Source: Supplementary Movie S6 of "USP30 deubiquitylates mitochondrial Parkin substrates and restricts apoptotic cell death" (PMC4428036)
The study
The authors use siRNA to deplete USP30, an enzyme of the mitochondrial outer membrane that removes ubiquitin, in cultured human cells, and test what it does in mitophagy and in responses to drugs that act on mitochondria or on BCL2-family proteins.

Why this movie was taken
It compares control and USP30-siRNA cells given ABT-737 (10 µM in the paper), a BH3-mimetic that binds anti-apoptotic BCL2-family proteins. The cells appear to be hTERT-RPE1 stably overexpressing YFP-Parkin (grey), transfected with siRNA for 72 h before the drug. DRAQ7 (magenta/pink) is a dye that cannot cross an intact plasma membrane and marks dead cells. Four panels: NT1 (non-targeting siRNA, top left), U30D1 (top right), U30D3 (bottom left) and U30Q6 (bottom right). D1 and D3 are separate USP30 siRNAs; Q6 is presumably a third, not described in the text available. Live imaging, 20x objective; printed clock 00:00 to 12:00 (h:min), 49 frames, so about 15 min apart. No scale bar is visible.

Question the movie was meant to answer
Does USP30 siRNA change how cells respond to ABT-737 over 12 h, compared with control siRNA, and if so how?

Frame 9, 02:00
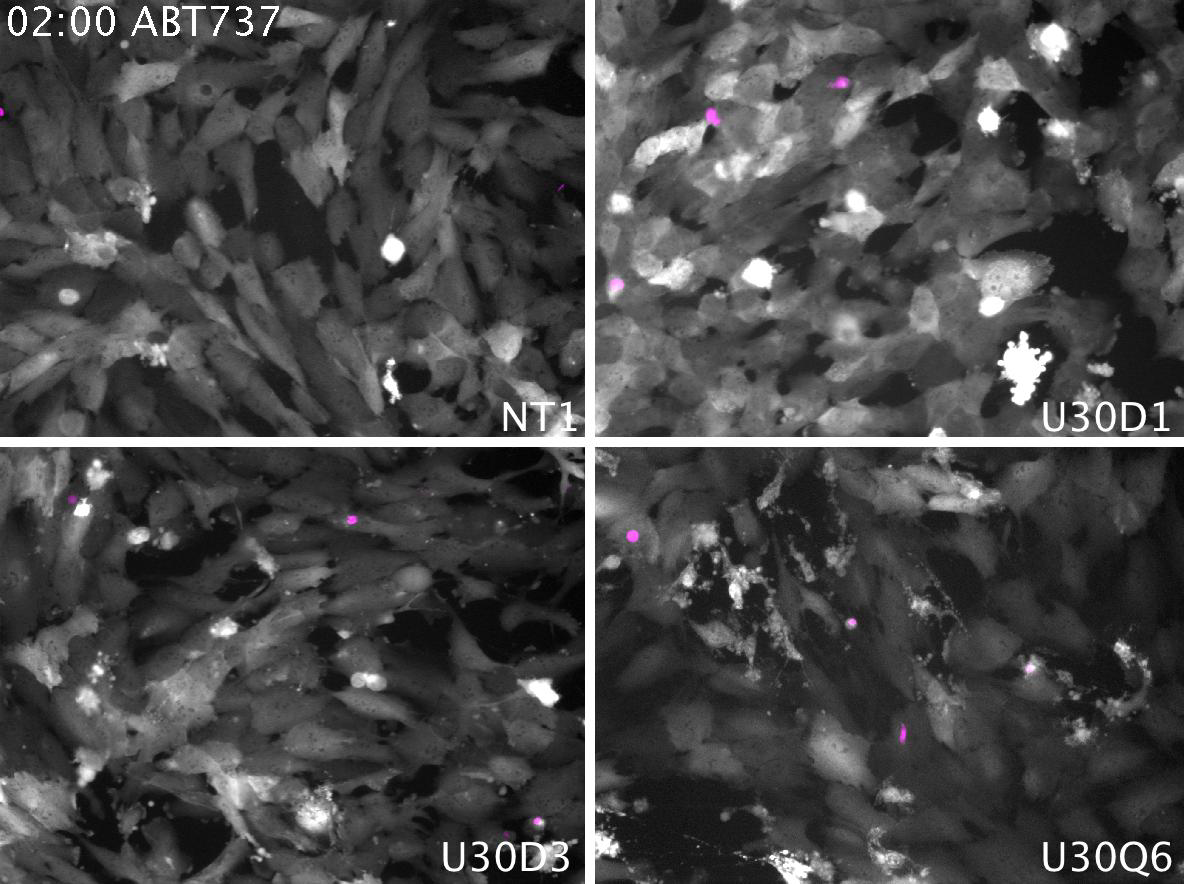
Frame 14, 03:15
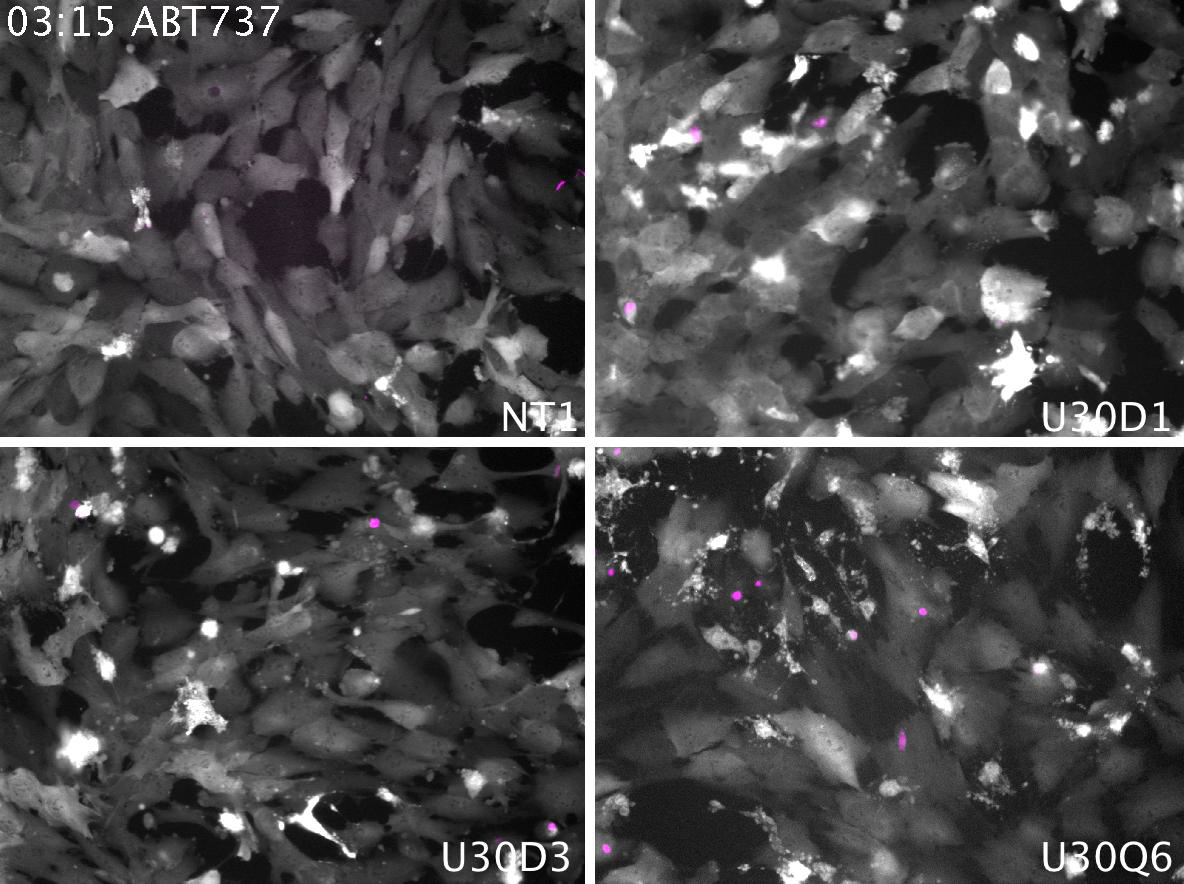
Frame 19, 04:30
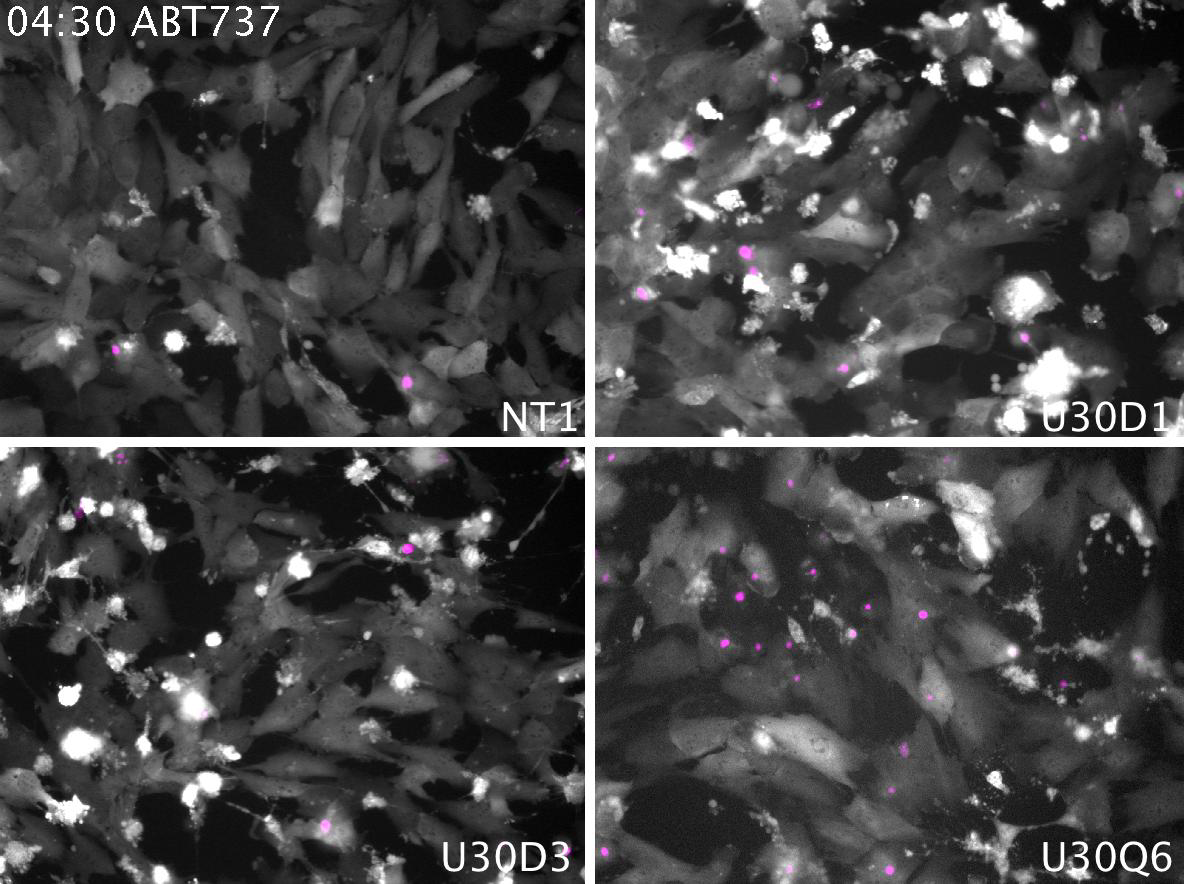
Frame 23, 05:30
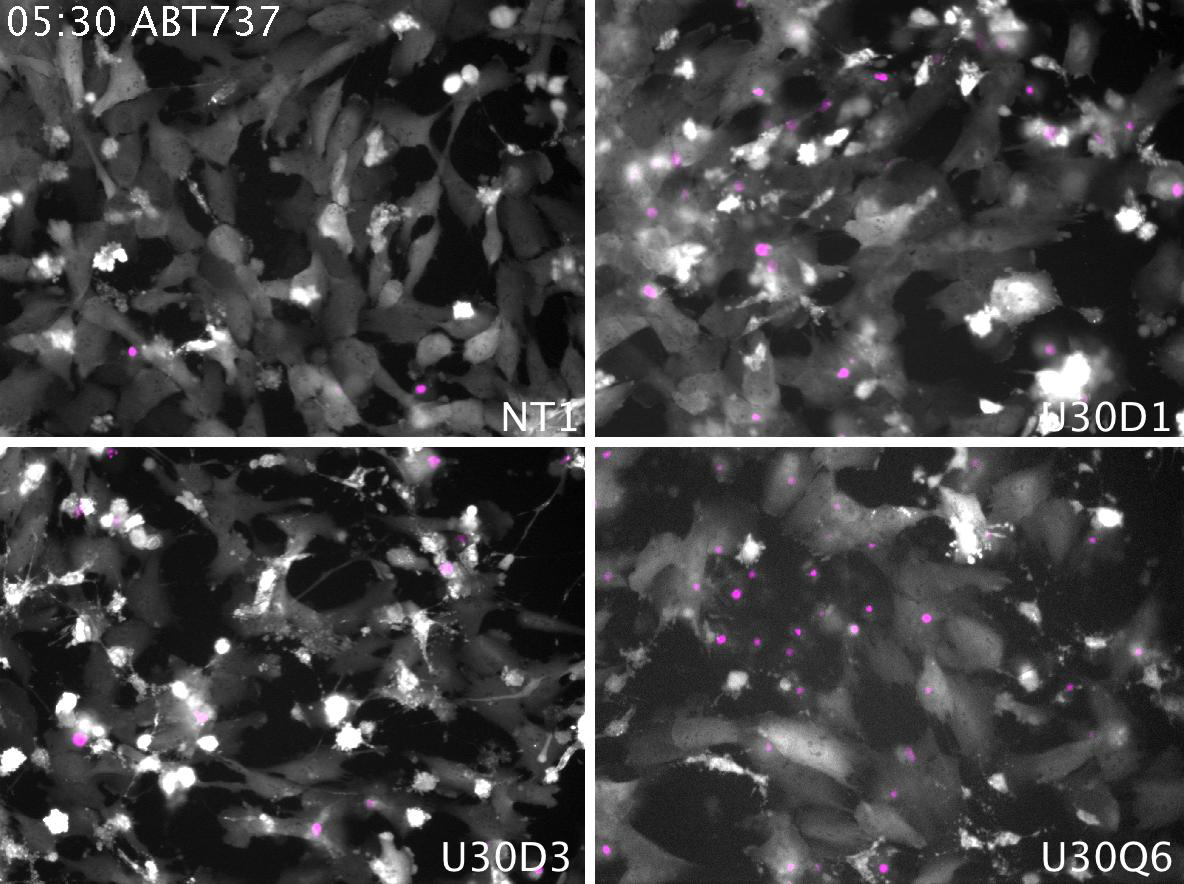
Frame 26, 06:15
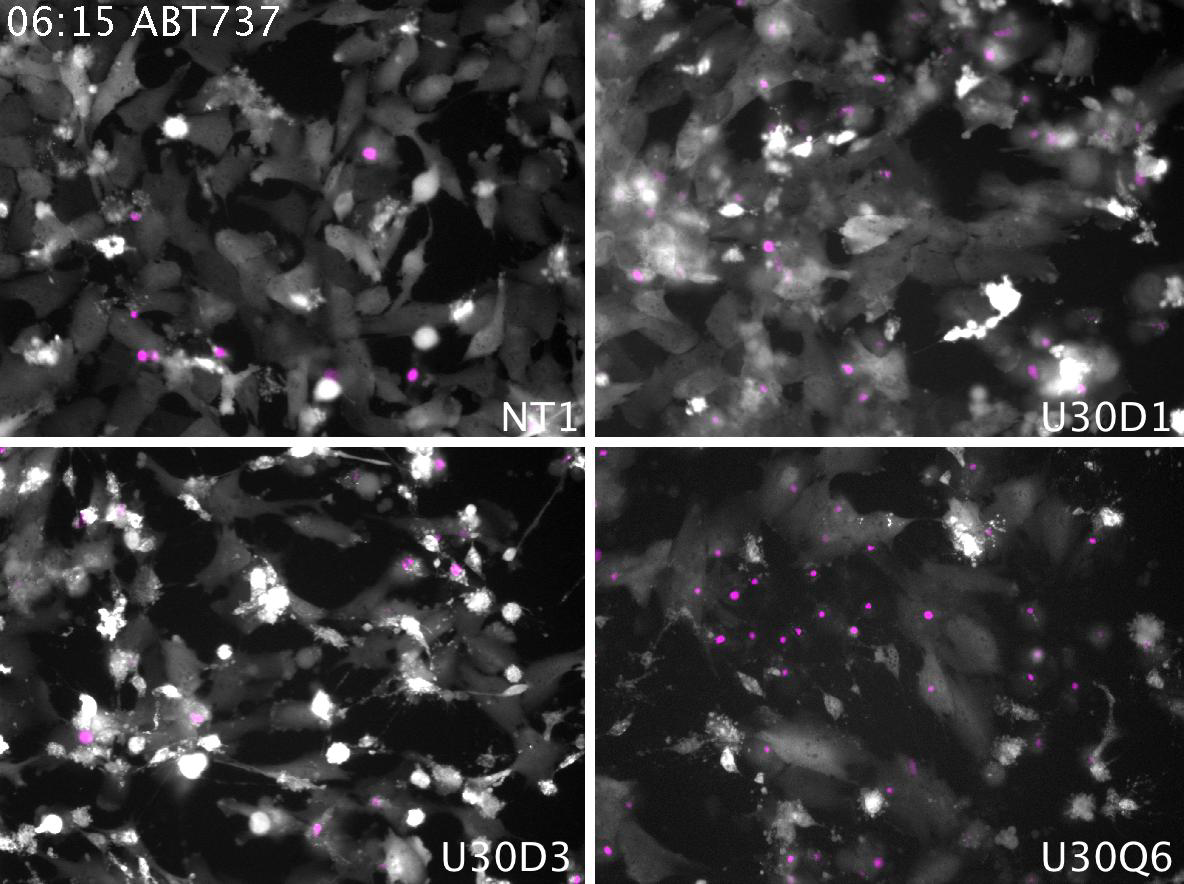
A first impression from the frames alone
One contracted cell body stays smooth and DRAQ7-negative for about six hours before apparent dye entry. Frames: a cell condenses around 02:00, is a smooth bright sphere by 02:15, and can be followed almost unchanged to about 07:45. A DRAQ7-positive body appears at its site by about 08:30. Other corpses in the same field lose YFP-Parkin and take up dye within one to two hours. The notes treat the delay as up to about two hours, so the step from collapse to rupture may vary as much as the step to commitment. Inference: corpses may differ in ATP reserve or in membrane-rupture machinery (gasdermin E, NINJ1), or this sphere may be an anucleate body with a dye-positive nucleus arriving beside it.

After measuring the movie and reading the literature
One dead-looking cell stays sealed for six hours
In one USP30-depleted field, one cell that had shrunk into a ball stayed impermeable for about 6¼ hours before it leaked, which is the slow end of a known, variable step that took about one to six hours in the other cells we could follow.

A cell killed through its mitochondria normally shrinks and blebs first and leaks later; DRAQ7 marks only the leak. What cannot be tested here comes first: the tracked cell carries no caspase or annexin label, and nothing in the movie bears on ATP, gasdermin E or NINJ1.

The observation holds for one cell. It appears between frames 8 and 9 (02:00), rounds up, and was followed in every frame to the end. Dye excess is zero until frame 33. At frame 34 (08:15) a compact DRAQ7 spot appears inside the same body while YFP-Parkin brightness falls from 211 to 150 over two frames. The lag is 6.25 h. The spot lies within the body, so it is nucleated and not a fragment joined by a neighbour.

One artefact mattered. About half the body is clipped to white through frame 28, where magenta cannot be seen. By frames 29-33 it is mostly unclipped and still negative, and stain persists once acquired, so the earlier negatives stand by inference. The body was not unchanged: it lost 45% of its area before leaking.

The contrast with neighbours was overstated. Of eight readable U30D3 cells including this one, two exceeded 5 h and two took 2 h; the other seven had a median of 3.0 h, and three further bodies were unlysed at 4.25-5.25 h. U30Q6 gave 1.25-3.25 h (17 cells) and NT1 0.75-2.75 h (4 cells). U2-OS cells in Movie S7 took 1.75-5.5 h with USP30 siRNA D3 (8 cells) and 2.5-4.0 h in control (4 cells), so lags of hours do not need USP30 loss. None of those reached 6 h. A possible U30D3-U30Q6 difference did not repeat in a fresh draw (p = 0.53) and is not claimed.

The best reading is apoptosis followed by late secondary necrosis. The paper supports apoptosis for this drug through PARP cleavage and BAX/BAK dependence. A living rounded cell is unlikely but not excluded; two U2-OS cells were round for about an hour before blebbing.

The paper reports endpoint percentages. Figs 1, 4, 5, S4 and S5, the text passages and the methods show no single-cell lag. The nearest paper opened, PMC5253725, reports 45 min to 3 h from caspase activation to loss of a soluble fluorescent protein; PMC5261025 shows annexin V preceding viability dyes by hours. What remains is a slow instance of a known process: 6.25 h in one cell and 5.75 h in another.

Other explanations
1. Another body, or an anucleate fragment plus a stained neighbour: about 3%. Continuous track, dye inside the body as YFP drops.
2. Dye masked by saturated grey: about 3%. Masking is real in frames 10-28, but unclipped frames 29-33 are negative. It could still lengthen lags of other bright U30D3 corpses.
3. Living rounded cell until shortly before dye entry: about 8%. It appears lobed and bright within one frame, never respreads or divides, and shrinks to 55% of its first area by f32. Two S7 cells show that a round phase can precede blebbing, but for about an hour.
4. Focus or tracking error: about 1% (inference from the continuous track).
5. Gasdermin E, NINJ1 or ATP as the cause of the spread: cannot tell; a compatible cause of explanation 1, not an alternative to it.

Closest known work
Nearest: PMC5253725 (opened, passages). Single-cell time-lapse; apoptotic cells lose a soluble fluorescent protein on average 45 min to 3 h after caspase activation. Same: delayed, cell-by-cell rupture. Different: other cells and drugs, and timed from caspase activation. Left as new: only that one RPE1 cell took 6.25 h and another 5.75 h.
PMC5261025 (opened, passages): annexin V markedly precedes DRAQ7 in MEFs; YOYO3 lags annexin V by a few hours, more for intrinsic-pathway inducers, and differs by cell type. Population curves.
PMC6288192 (opened, passages): blebbing over 4 h with no GSDME effect in Jurkat/THP-1. PMC12697764 (opened, passages): GSDME-independent secondary necrosis. PMC8720079 (opened, passages): GSDME pores. PMC5216131, PMC10657445: abstracts only.

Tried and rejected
Automatic blob tracking for a full lag distribution mostly linked dye-positive ghosts, so lags were read by eye. Many drawn events were unreadable because bodies moved or clustered; this selects still, isolated cells. U30D1 was too blurred to read. An siRNA difference in lag did not repeat in the new draw (p = 0.53), and NT1 vs U30D3 was not significant (4 vs 4, p = 0.11). DRAQ7 object counts per panel do not inform lag.

